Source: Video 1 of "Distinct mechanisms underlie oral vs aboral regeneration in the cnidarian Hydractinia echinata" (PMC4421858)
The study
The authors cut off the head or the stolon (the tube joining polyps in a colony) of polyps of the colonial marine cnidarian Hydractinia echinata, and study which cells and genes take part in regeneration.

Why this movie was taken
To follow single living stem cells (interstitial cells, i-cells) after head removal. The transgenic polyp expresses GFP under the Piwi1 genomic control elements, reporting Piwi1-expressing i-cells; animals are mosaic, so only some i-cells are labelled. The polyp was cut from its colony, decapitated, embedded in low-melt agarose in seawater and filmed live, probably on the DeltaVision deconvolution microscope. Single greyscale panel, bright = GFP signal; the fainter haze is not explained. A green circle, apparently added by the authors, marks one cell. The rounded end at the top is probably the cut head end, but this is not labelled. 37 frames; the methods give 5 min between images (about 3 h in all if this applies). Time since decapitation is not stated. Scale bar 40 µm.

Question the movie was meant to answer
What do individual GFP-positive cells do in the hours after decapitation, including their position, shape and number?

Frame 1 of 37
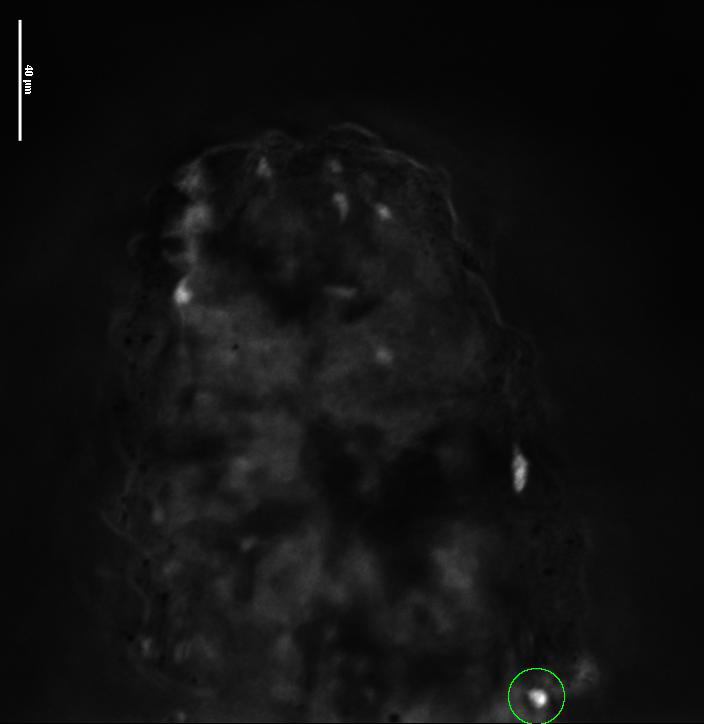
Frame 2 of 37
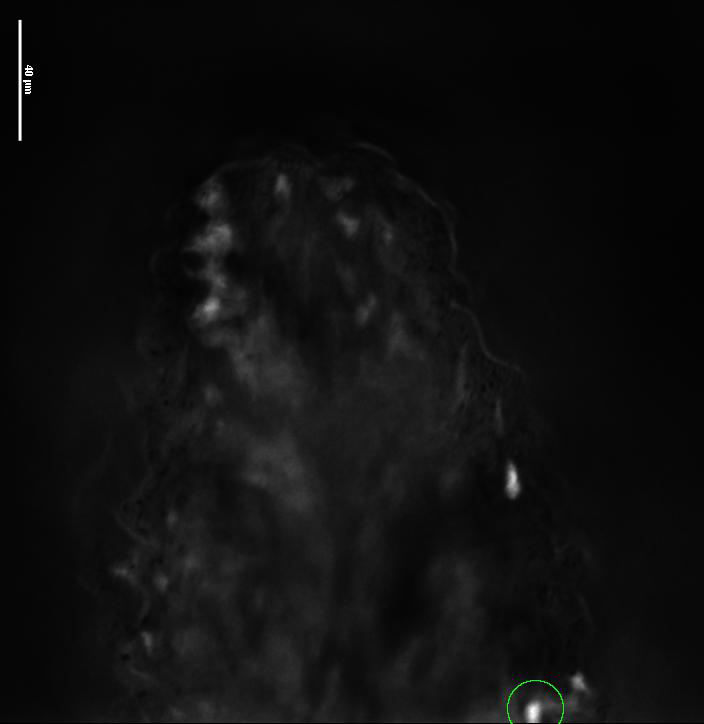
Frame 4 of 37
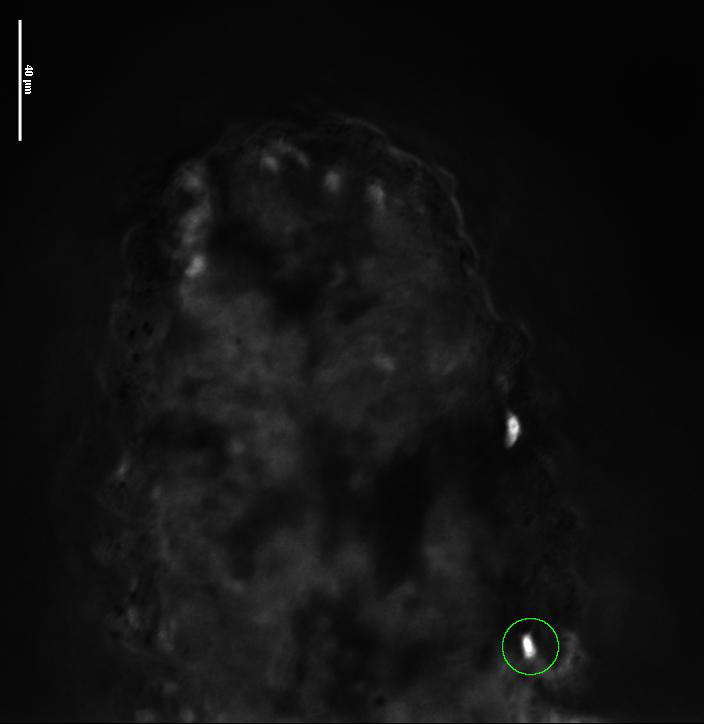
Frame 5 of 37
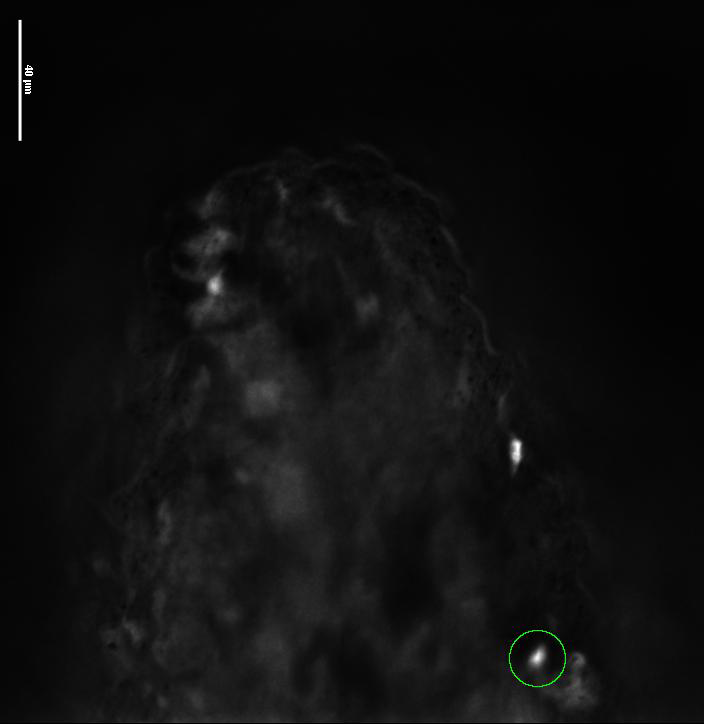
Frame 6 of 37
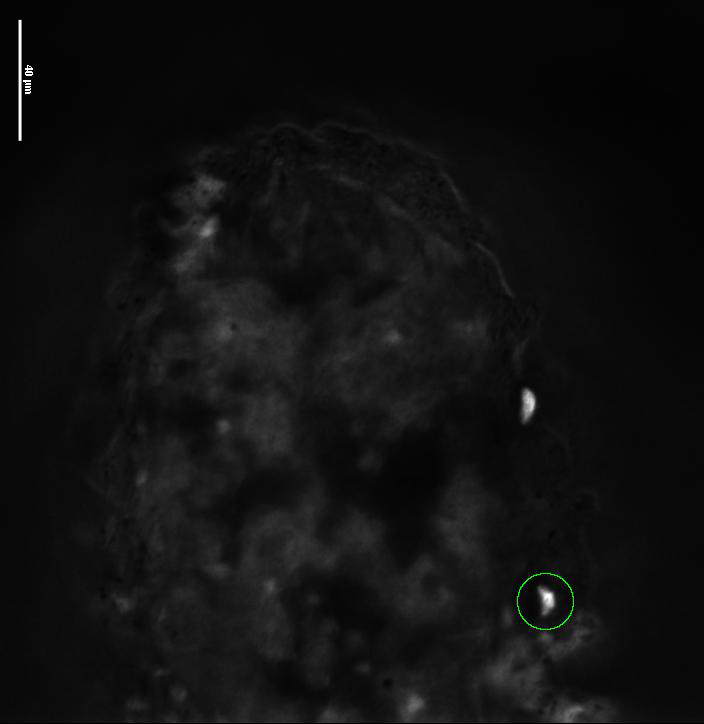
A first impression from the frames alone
Piwi1-reporter cells side by side differ strongly in motility. By frame 16 the circled cell gains about 60 µm on the tip and the upper labelled cell, on the same flank, only about 12 µm. The upper cell also changes from spindle to rounded and bell shapes without a lasting headward process, while the companion carries a long one and advances. One reporter may therefore mark distinct states, such as recruited i-cells, resting i-cells or progeny retaining GFP. The state of each cell is inferred, not shown.

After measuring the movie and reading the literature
Neighbouring stem cells travel at different speeds
On one flank of one regenerating polyp, one labelled stem cell stayed put while two others passed it on the way to the wound, but both travellers later halted, so being still or moving does not by itself show two kinds of cell.

The decisive tests for the claim of distinct cell states, staining the same cells and following them in depth, cannot be run on this movie. What follows concerns four cells in one polyp.

After a Hydractinia polyp loses its head, stem cells from the lower body move up to build the new one. The first reader noticed that two labelled cells on one flank behaved differently. That is correct. Between frames 1 and 16 the circled cell gained 59 µm on the tip and the upper cell 13 µm. The polyp contracts, so I also placed the tracks in tissue coordinates: 3.8 against 0.0 µm per frame through frame 17, unchanged when bright cells were erased from the registration. The distance between the cells shrinks directly from 75 to 15 µm, nearly all after frame 4. A companion with a long process overtakes both. Contraction, drift or focus do not explain this.

Whether it means different kinds of cell cannot be told. Two of the four cells, the circled cell and the companion, go from moving to halted, while a trailing cell still climbs at about 2.5 µm per frame. So stillness is not proof of a resting class. But the two halt next to each other near the shoulder and may simply have arrived. None of the four was clearly seen to restart. I first thought the upper cell had itself moved in frames 1-5; that signal vanishes when frames 1 and 5 are left out. Figure 5F hints that it sat lower earlier, but this is by eye and the panel's time is undocumented. Elongation does not reliably predict speed.

I favour migration on individual schedules that ends in halting, at about 0.45. Fixed classes (0.3) and a hold by the outer layer, against whose fold the upper cell lies (0.2), remain open. The upper cell is lost after frame 18. Video 2 is too dense to test this, and my tracking there failed.

The authors already wrote that not all i-cells migrate, "consistent with migratory vs non-migratory i-cell sub-populations", and their figures show labelled cells at the tip with many left below. A 2023 study in stolons noted cells "changing their migratory behavior within hours". What is left is a small measured example. The frame interval is uncertain, so speeds are per frame.

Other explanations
1. Distinct cell classes (migratory vs non-migratory i-cells, or progeny retaining GFP), the first reader's reading: about 0.3. For: U is flat for about 13 frames while 2 cells pass; the authors infer non-migratory i-cells; long-lived GFP persists in progeny (PMC10234598). Against: C and K also halt; U's net signal overlaps C's (about 21-46k vs 25-56k), though a brightness overlap cannot exclude progeny. No state marker exists in the movie.
2. Different layer or mechanical hold: U lies at the lower end of an outer-layer fold by frames 15-18, C and K end deeper: about 0.2. A single plane cannot exclude it.
3. Contraction, drift or focus creating the difference: about 0.03. Against: direct C-U distance, two ROIs and two references agree.
4. Identity swap of C and U at frames 18-19: about 0.02 as an explanation, since it cannot affect frames 1-17; about 0.1 that it affects who is circled later, which would alter the claim that C itself halts.

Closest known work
Nearest: PMC4421858 (source, opened): same movie; already proposes migratory and non-migratory i-cells and reports stopping for mitosis. Left as new: measured speeds of neighbouring cells and the halting of C and K without visible division in this movie.
PMC10234598 (opened): Hydractinia stolons; "cell migration patterns are unpredictable, with cells changing their migratory behavior within hours"; dim GFP in progeny. Same: changing migration in labelled i-cells. Differs: stolon grafts, no head regeneration, no tracks in the passages read.
PMC9173746 (opened): i-cells differentiate while migrating orally; Piwi1 reporter animals contain i-cells and progeny. Differs: no motility comparison in the passages read.
PMC7098123 (opened): review, no motility comparison in the passages read; cites Künzel 2010 and Boehm & Bosch 2012, which I did not open.
PMC5647329 (not opened, abstract): intermittent migration of T cells, a general precedent.

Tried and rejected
My first reading, that U itself moved and then paused: rests on frames 1 and 5 and is withdrawn as a claim (a shuffle test gave P 0.01-0.04, but it treats frames as independent and errors are not). A pause of C at frames 22-25: P 0.07. Tip distance alone: tip moves up to 100 px with contraction. Outer fold as landmark: reshapes, read by eye. Shape as readout of speed: no consistent link. Video 2 tracking: failed. Brightness as a progeny marker: overlap, some C pixels near saturation. U after frame 18: identity not secure.

